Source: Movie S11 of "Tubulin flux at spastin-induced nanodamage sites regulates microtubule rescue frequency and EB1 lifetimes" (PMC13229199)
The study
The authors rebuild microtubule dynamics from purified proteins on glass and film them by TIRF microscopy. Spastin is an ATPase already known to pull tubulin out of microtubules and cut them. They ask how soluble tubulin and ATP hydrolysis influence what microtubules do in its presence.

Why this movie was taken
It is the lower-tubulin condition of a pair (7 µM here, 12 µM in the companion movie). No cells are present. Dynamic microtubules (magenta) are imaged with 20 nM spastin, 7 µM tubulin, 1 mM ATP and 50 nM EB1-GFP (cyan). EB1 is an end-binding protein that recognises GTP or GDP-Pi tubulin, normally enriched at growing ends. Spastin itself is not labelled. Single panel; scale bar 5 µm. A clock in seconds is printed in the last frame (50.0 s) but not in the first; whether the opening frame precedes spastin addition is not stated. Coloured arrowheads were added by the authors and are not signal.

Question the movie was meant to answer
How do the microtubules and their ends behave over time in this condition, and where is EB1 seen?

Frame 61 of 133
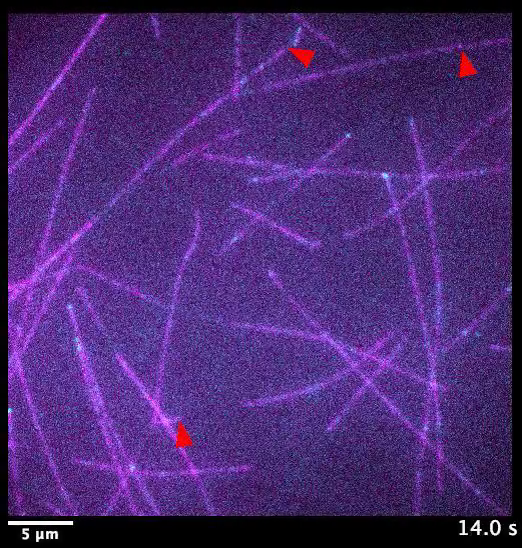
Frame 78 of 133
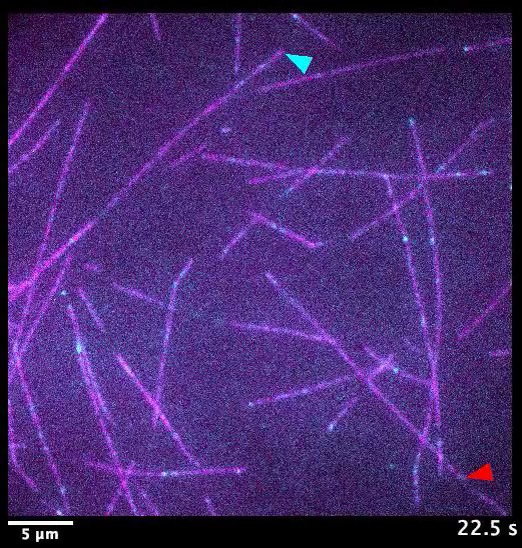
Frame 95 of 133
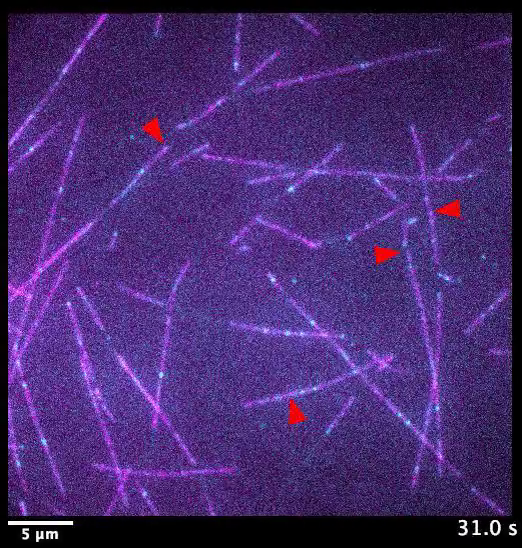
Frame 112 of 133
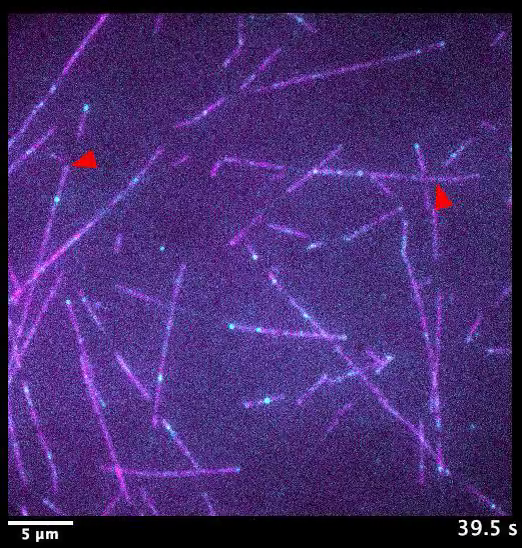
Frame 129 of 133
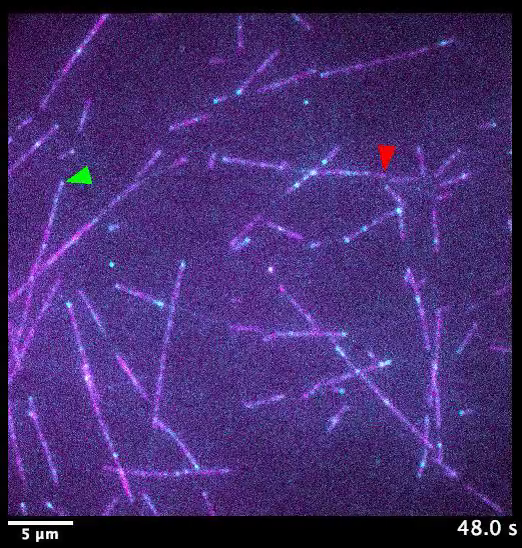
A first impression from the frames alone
A sharply bent, EB1-marked microtubule straightens instead of breaking. Seen: after shedding its end piece this filament has a clear bend below its new tip, with EB1 at and near the bend (frames 65-91). The bend relaxes through about 31-34 s. By 36-42 s the shaft is nearly straight, with about the same length and the end piece still attached. Elsewhere bends usually go on to separation. Known: spastin removes tubulin from the wall, and soluble tubulin can refill the damage. Inference: a softened stretch may recover its stiffness, so hinge formation could be reversible and straightening could serve as a mechanical readout of repair that does not rely on EB1. A surface attachment letting go could also straighten it.

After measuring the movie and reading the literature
Enzyme-damaged microtubule bends, then straightens without breaking
One microtubule exposed to the cutting enzyme spastin bent by about 20 degrees near its end for about 15 seconds, then straightened within about 2 seconds without breaking; a second did so in the companion movie, and whether repair or release from a contact caused it cannot be told.

Spastin pulls tubulin out of microtubules, which then break or are refilled from solution. The first reader saw one filament bend and straighten, and suggested a hinge whose stiffness recovers. The tests that would decide the cause cannot be run here: soluble and lattice tubulin share a dye, surface contact was not recorded, and the ATPγS and no-enzyme conditions have no movies.

The event itself is real, in 1 of 1 filament traced. After shedding its end piece at 16 s, it is bent by 16-18 degrees, peaks near 28, and averages 20 until 31.5 s. It falls to 9 degrees by 33.5 s and stays near 7, slightly above its start. Length changes by only 0.05 µm across the straightening and tubulin speckles persist between successive windows (r=0.85-0.93), so the bent piece was not replaced. Some slower loss or slippage remains possible. Drift, repeated frames and a common jerk do not explain it.

The cause is open. For repair: tubulin at the vertex dips while the bend is greatest and recovers by the time it straightens, and EB1 sits near the vertex. Against repair: control stretches drift by up to half as much, the stretch just below the vertex stays thin throughout, vertex EB1 does not clearly change, and EB1 also marks straight shaft. EB1 on the arm beyond the vertex declines as the filament straightens, which either reading allows. For release of a held arm: the angle was steady, then changed in about 2 s, and the bend began as an S-shape while the tip looked held. Against release: no anchor is visible, and tip loss came after straightening rather than before.

The companion 12 µM movie has one further filament, picked by eye. It goes from about 50-60 to 13 degrees, with bright EB1 near the bend. Its end parts from a neighbour as the bend eases, but the largest drop comes later, with the end already free. Three other movies were sampled too sparsely to score. Bends that part, such as the V-shaped filament, were not counted.

The source text and the two figures showing this experiment do not describe bending. The idea is in print: 18% of microtubules bent by laser damage in tubulin alone straightened, read as repair. Kinesin-buckled microtubules showed no kinked intermediates. What is left as new is two spastin examples with EB1 near the bend. I put release at about 45% and repair at about 40%. Two-colour tubulin, a contact readout and a count of bend fates would decide.

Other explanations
1. Soluble tubulin repairs a damaged hinge (~40%). For: laser-damage precedent (PMC7280784); EB1 near the vertex in both filaments; vertex tubulin dips to 0.92 and is already back to 1.14 by 31.5-33.5 s; EB1 on the distal arm then declines (2.39 to 0.89), as ageing repaired lattice could; S12's main drop came with its end free. Against: vertex recovery (+0.37) is less than twice the control drift (0.2); the stretch just below the vertex stays thin (0.62-0.67) through straightening; vertex EB1 does not change clearly; EB1 spots also occur on straight shaft; one dye in both tubulin pools. 
2. Out-of-plane rotation or focus of a bent arm (~8%): the S12 left arm leaves and re-enters the TIRF field, and depth could mimic a tubulin dip; in S11 distal tubulin stays 0.96-1.35 and length does not jump. 
3. Bent piece lost and regrown (<3%): against it, checks. 
4. Flow, drift, display (~4%): checks. 
The leading reading and rival 1 may act together.

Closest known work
Nearest: PMC7280784 (opened), CLASP repair. Microtubules bent >10 deg after laser damage in tubulin alone usually broke, but 18% (of 22) 'straightened again, suggesting that they were repaired'; 62% with CLASP2α; tubulin intensity followed through straightening. Same: bend, two fates, straightening used as a repair readout. Differs: laser damage, no spastin; the passages read report no EB1 at the vertex. Left as new: two spastin-treated examples with EB1 near the bend; mechanism untested. 
PMC13159159 (opened): kinesin buckling breaks microtubules with no kinked, softened intermediates seen; here bends last seconds under spastin. 
PMC6053307 (abstract only): softening under large bending. 
Schaedel et al. 2015: recalled, could not be opened; a lead only.

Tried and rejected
Loss and regrowth (rejected). EB1 at the vertex as a marker of the moment of straightening (flat within error). Tubulin refilling as proof (controls drift up to 0.2; the neighbouring stretch does not refill in step). Tip shrinkage as the trigger (it follows). Neighbour release as the full cause in S12 (largest drop comes later). Tracker failures not used: tips before 14 s, and S12 frames 49, 67, 91 and 93. 'Bends elsewhere usually part' was seen in examples (V-shaped filament) but never counted.

